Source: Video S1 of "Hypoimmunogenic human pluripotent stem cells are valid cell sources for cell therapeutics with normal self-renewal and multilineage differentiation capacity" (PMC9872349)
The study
The authors edited human embryonic stem cells (line WA09/H9) to change their HLA class I molecules, by knocking out B2M with or without adding HLA-G fusion proteins. They compare the edited lines with unedited wild-type cells in self-renewal and in differentiation to neurons, cardiomyocytes and hepatocytes.

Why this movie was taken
It shows the wild-type (unedited) control after cardiac differentiation (CHIR99021, then IWP2, in RPMI/B27 medium); three companion movies show the edited lines. It is a single-panel, transmitted-light view of a living culture, with no fluorescent marker, so brightness and colour do not report any specific molecule. No labels, clock or scale bar are visible in the frames supplied. The day of differentiation at filming, the frame interval and the scale are not stated for this movie. The file has 24 frames, of which only about 5 are distinct. The paper does not identify the individual structures in the field.

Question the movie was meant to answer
How do wild-type cells behave in live culture after cardiac differentiation; is there any movement, and if so, where and in what pattern?

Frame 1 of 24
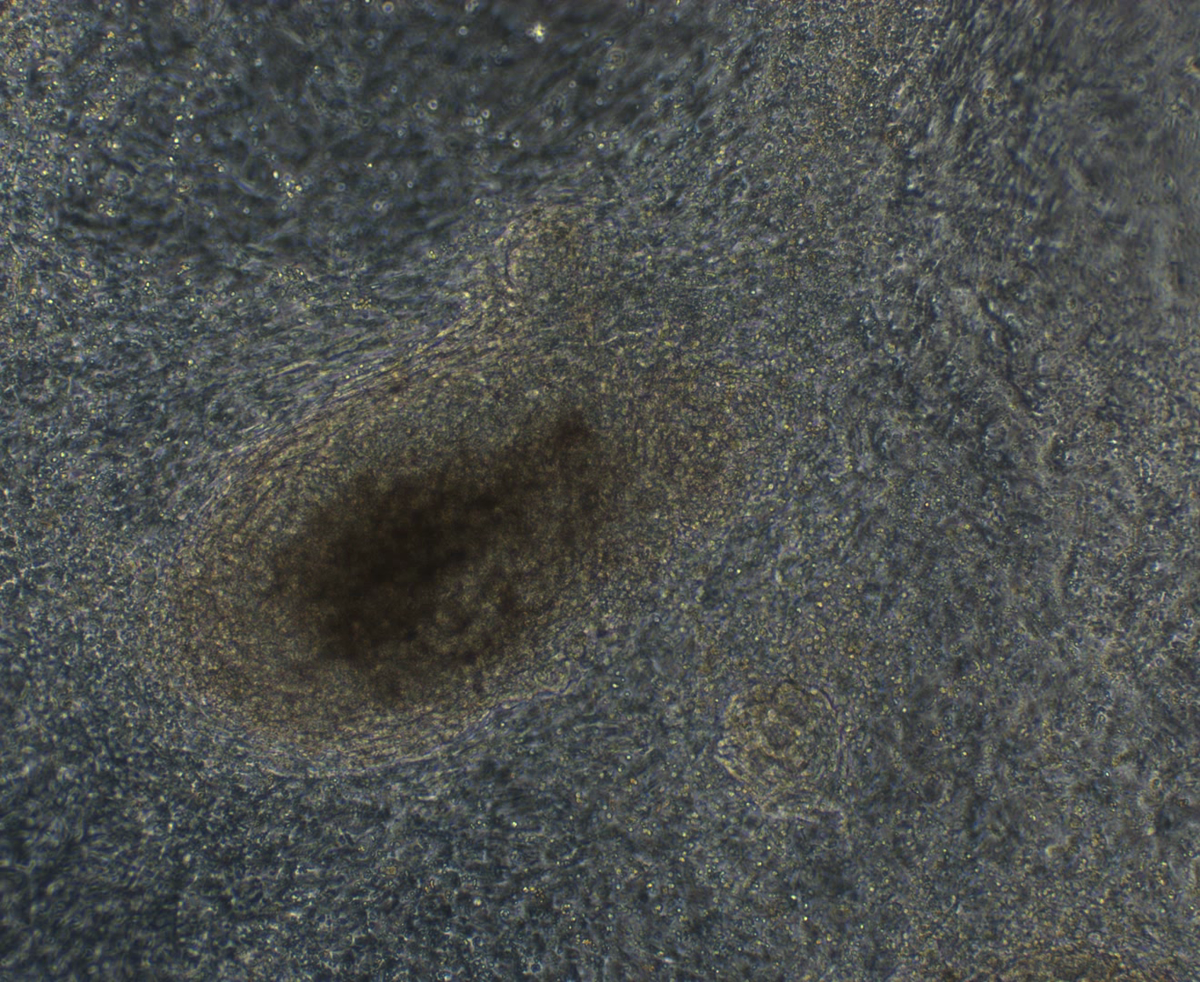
The wild-type H9 cells, taken through a Wnt-on (CHIR99021, a GSK3 inhibitor), Wnt-off (IWP2, which blocks Wnt secretion) sequence, have formed a crowded, uneven culture. In other work this sequence drives pluripotent cells into mesoderm and then toward cardiac fate, usually leaving cardiomyocytes mixed with stromal-like cells. Here the cells have piled into an elongated mound whose core is so thick that little light passes through it, while the surrounding sheet is thin enough to show fine cellular texture. Elongated cells or matrix wrap the mound's flank in concentric, parallel layers, which suggests that tension aligns them around it, though growth and crowding could do the same. A much smaller rounded cluster sits apart in the sheet.

If the mound contains cardiomyocytes, they should contract spontaneously: membrane depolarisation admits calcium, the sarcoplasmic reticulum releases more, and myosin pulls on actin in the sarcomeres. Gap junctions would spread each impulse so that coupled cells shorten together and tug on their passive neighbours. The movie tests for that in the unedited control. One still frame cannot show beating or cell identity, and the dark core reports thickness or density, perhaps with some dead cells, rather than cardiac fate. The next frames must show whether tissue shortens and returns, and where.

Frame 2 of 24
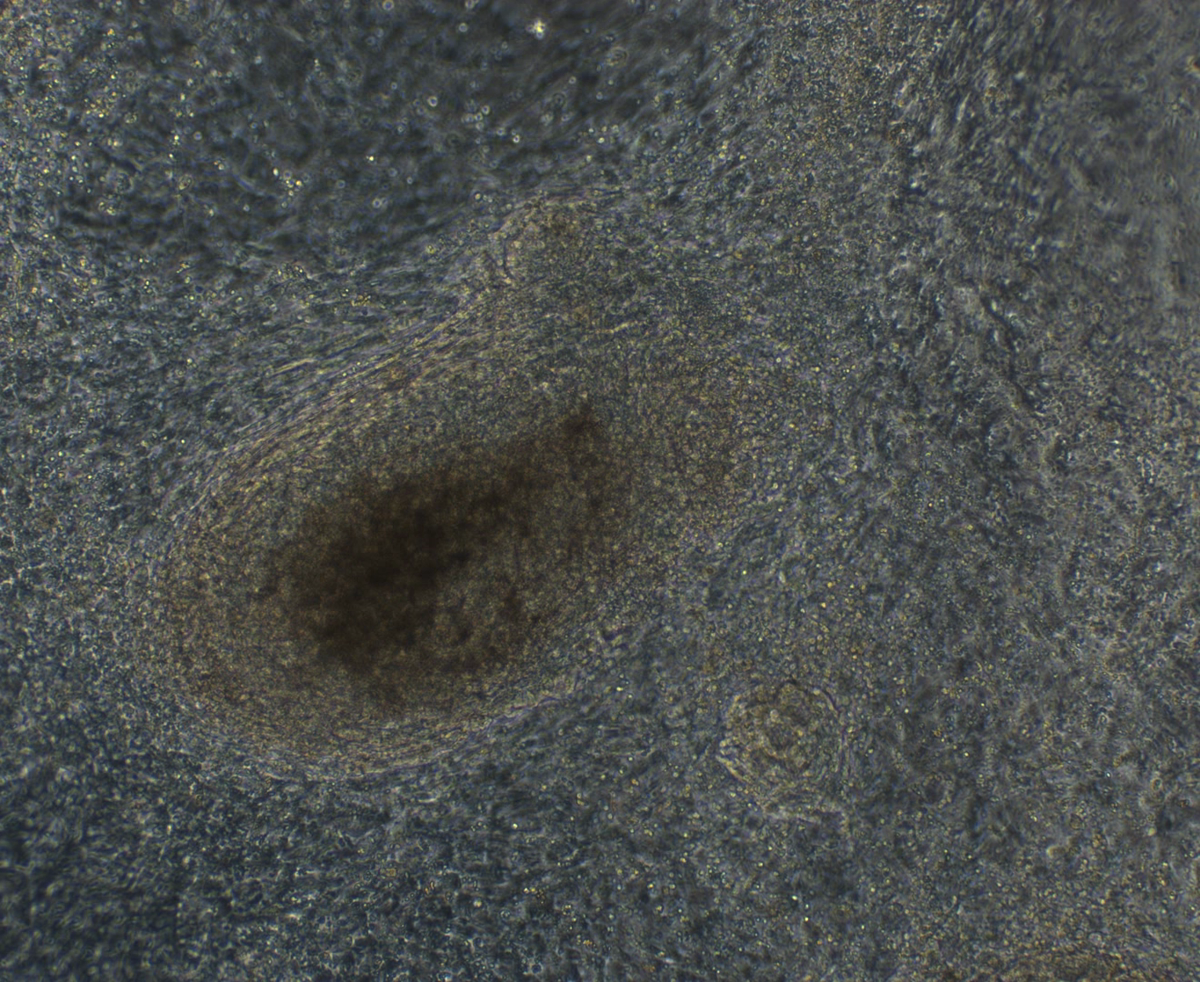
The mound changes shape within a single frame step: tissue on every side of its core moves outward and the core becomes slightly less opaque, as if thick tissue were spreading and thinning. The dark tip and the opposite end move apart, lengthening the core by about 5%, and it widens by about 4%. The flank and the tissue around the shoulder lobe beside the mound swing out furthest, while the middle of the core hardly moves. The distant sheet shifts outward too, but only about a tenth to a third as far, and in opposite directions on opposite sides of the mound, so stage drift does not explain the motion. The small separate cluster moves with the sheet around it, probably carried passively.

This fits relaxation of contractile tissue: as calcium is pumped back into the sarcoplasmic reticulum and out of the cell, myosin releases actin, and stretched matrix and neighbouring cells recoil. If so, frame 1 caught the mound already shortened, and its density partly reflected that. Coordinated displacement suggests coupled cells, but one step cannot show rhythm or exclude the opposite phase, and without a frame interval its speed is unknown. A return toward the compact shape would support beating.

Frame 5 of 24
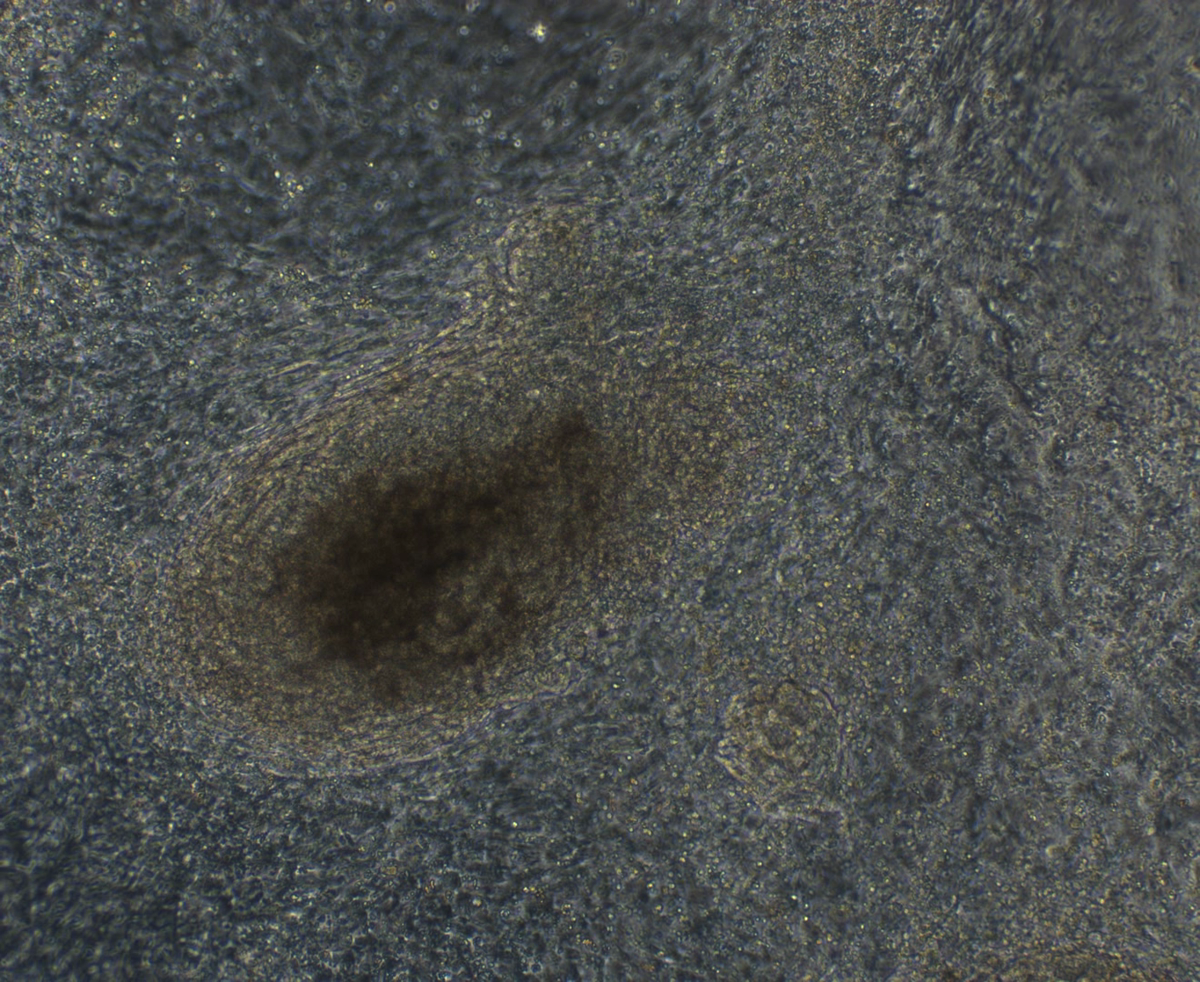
The mound now pulls itself back in, reversing the spreading seen in frame 2, as expected if its contractile cells have shortened again. It stays extended in frame 3, has moved only about a tenth of the way back in frame 4, and is almost exactly as compact as in frame 1 by frame 5. A brief compact state separated by a longer extended one is what beating muscle should give if the extended shape is its resting state. The dark tip, the opposite margin, the flank layers and the shoulder lobe all converge on the upper middle of the core, which barely moves and turns more opaque as tissue bunches up. The distant sheet creeps toward the mound from every side, a tenth to a third as far as the flank, and carries the small cluster with it. This places the force in or around the mound, with the sheet absorbing most of the pull.

Underneath, a new calcium rise has probably re-engaged myosin with actin across electrically coupled cardiomyocytes, with the wrapping layers perhaps carried along passively. Out-and-back motion favours beating over one-way spreading or slow migration, and supports the earlier reading that frame 1 was a shortened state. One reversal shows neither rate nor regularity. The still point need not be the pacemaker, because electrical spread and contractile motion can start in different places in cardiomyocyte sheets (PMC7511828).

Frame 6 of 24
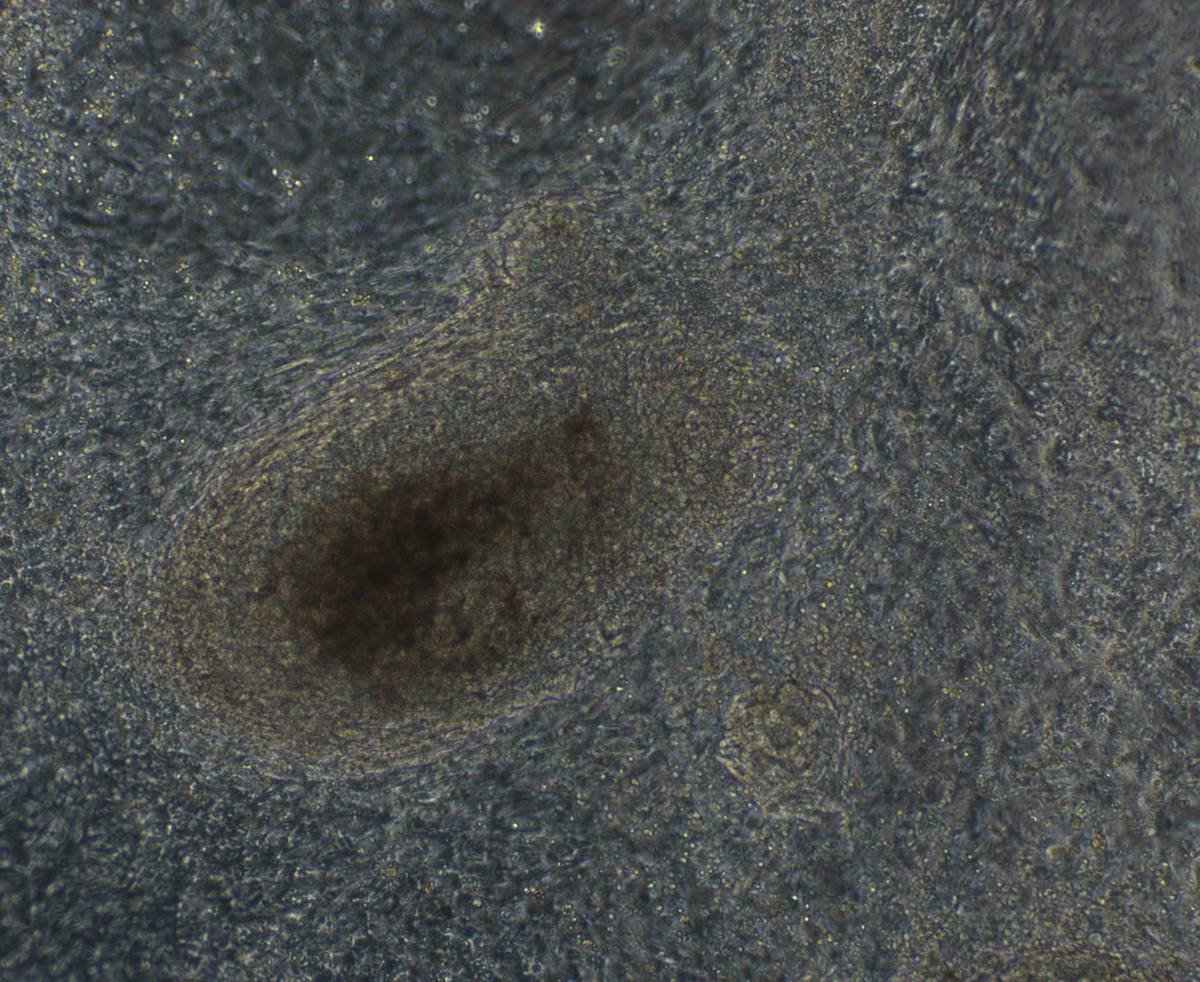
The mound lengthens and widens again, most simply because its contractile cells are relaxing after the shortening seen in frame 5. The dark tip moves back outward while the opposite end of the core and its surrounding rim shift the other way, and the core thins enough to let more light through. The tissue returns to within about 2% of the motion range from its frame 2 shape, so recoil is essentially complete and leaves no lasting deformation. Layers next to the mound swing outward and pack closer together, and along the upper flank the inner layers also slide past the outer ones. A streak just beyond them moves only about a quarter as far. Most movement therefore dies out within the flank, so these layers probably act as a compliant cuff between moving tissue and a more firmly held sheet. The small cluster drifts with the sheet around it and does not change size measurably, giving no sign of contracting on its own.

Underneath, falling calcium has probably released myosin from actin, letting stretched neighbours and matrix recoil. Seeing compact and extended states alternate again strengthens the case for beating and makes one-off spreading less likely. The rate remains unknown without a frame interval.

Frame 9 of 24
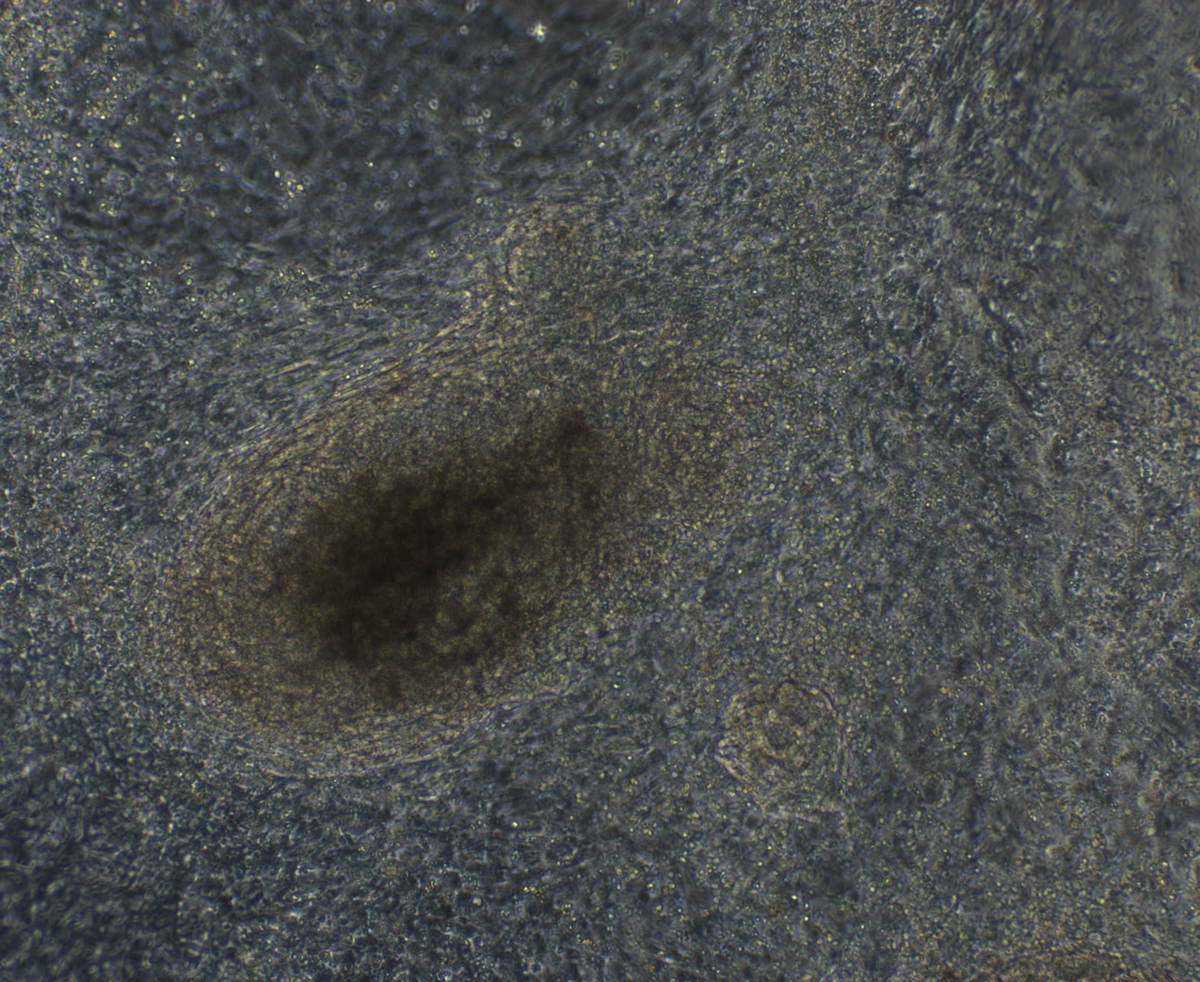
The mound gathers inward again, so the compact and extended states keep alternating and its contractile cells have most simply shortened once more. It stays extended in frame 7, has moved about a tenth of the way in frame 8, and is fully compact in frame 9, four frames after the last compact state, as that one was four frames after frame 1. The dark tip draws back toward the core, the blunt far end and its rim move in to meet it, and the lower core rises nearly as far, while the upper middle of the core stays almost still. The core therefore shortens about 4% along both its long and short axes, which suggests contractile cells pulling in many directions rather than one aligned bundle. The flank layers swing inward and fan apart, undoing the packing seen in frame 6. The distant sheet and the small cluster are tugged only slightly toward the mound.

Underneath, a calcium rise probably spreads through gap junctions and re-engages myosin across many cells, with the cuff pulled along passively. This contraction resembles the one in frame 5 but is slightly weaker, about 94% of its size, so it is most likely a separate beat and supports reversible, local beating over drift or migration. Equal spacing hints at a regular rhythm, though sparse sampling could hide beats. Rate and pacemaker site remain open.

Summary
Wild-type H9 cells, taken through Wnt activation and then Wnt inhibition, have formed a thick elongated mound within a thinner, mostly passive sheet. The mound is compact in frames 1, 5, 9, 13, 20 and 24 (in frame 20 only about three quarters as much) and extended or nearly so in the frames between. In each compact state tissue from all sides converges on the upper middle of the core, which hardly moves. The core shortens about 4 to 5% in length and about 4% in width, the flanking layers follow, and the distant sheet is tugged a tenth to a third as far. This pattern is best explained by contraction and recoil. In cardiomyocytes generally, depolarisation raises calcium, myosin pulls on actin, and calcium removal lets the tissue relax. Gap junctions probably let many cells act together here. The core probably darkens on shortening because the tissue thickens, though a focus shift could contribute. Late on, in frames 22 to 24, a second patch at the edge of the field, beyond the small cluster, pulls the sheet its own way. Neither calcium nor cell identity was measured, and calling the compact state contracted is an inference, supported by its briefness. Frame numbers are the only times available.

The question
The movie answers it largely. Wild-type cells do move: one mound and its adjoining layers contract and recoil repeatedly, always around the same still point and returning to nearly the same resting shape. Opposite displacements on opposite sides exclude stage drift, and full recoil argues against migration or one-way spreading. The frames are not repeated images, since the contractions differ in size. Compact states come four frames apart up to frame 13, then seven, then four. Frame 16 is about a fifth contracted, so a beat may have fallen between samples, or the rhythm may have paused. The true rate, pacemaker site and proportion of beating cells remain unknown. The companion movies of the edited lines also show brief local contractions, but without known frame intervals or matched fields they cannot be ranked against this one.

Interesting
1. The flank layers pack together as the mound lengthens and fan apart as it shortens, and on the upper flank they also slide past one another; a streak just beyond moves only about a quarter as far. They may be a compliant stromal cuff absorbing strain. I am fairly sure of the motion, unsure of the cell type. Troponin T, vimentin and collagen staining, and cutting the cuff, would test this.

2. The core shortens almost equally along and across its length, around a still point in its upper middle. Myofibrils pointing in many directions could do this; so could a contractile ring drawing in a passive or dying centre, although the core itself compresses. Confidence is high for the motion, low for the cause. Traction-force microscopy, sarcomere and viability staining of sections, and calcium imaging would separate these. The still point is a mechanical balance point, not necessarily the pacemaker.

3. A second patch, mostly outside the field, draws the sheet toward itself in frames 22 and 23, while the main mound is still nearly relaxed, and both pull in frame 24. It may be a separate contractile focus with its own, slower or rarer contraction, or a one-off pull. Confidence is high for the motion, low for its nature. A wider, timed recording with a calcium dye would show whether the two foci are electrically independent.

4. The small rounded cluster moves with the sheet around it and shows no measurable contraction of its own. It may be non-cardiac, immature or electrically uncoupled, or simply quiet here. Confidence is moderate for the lack of contraction, low for the reason. Pacing, with troponin T and connexin 43 staining, would decide.

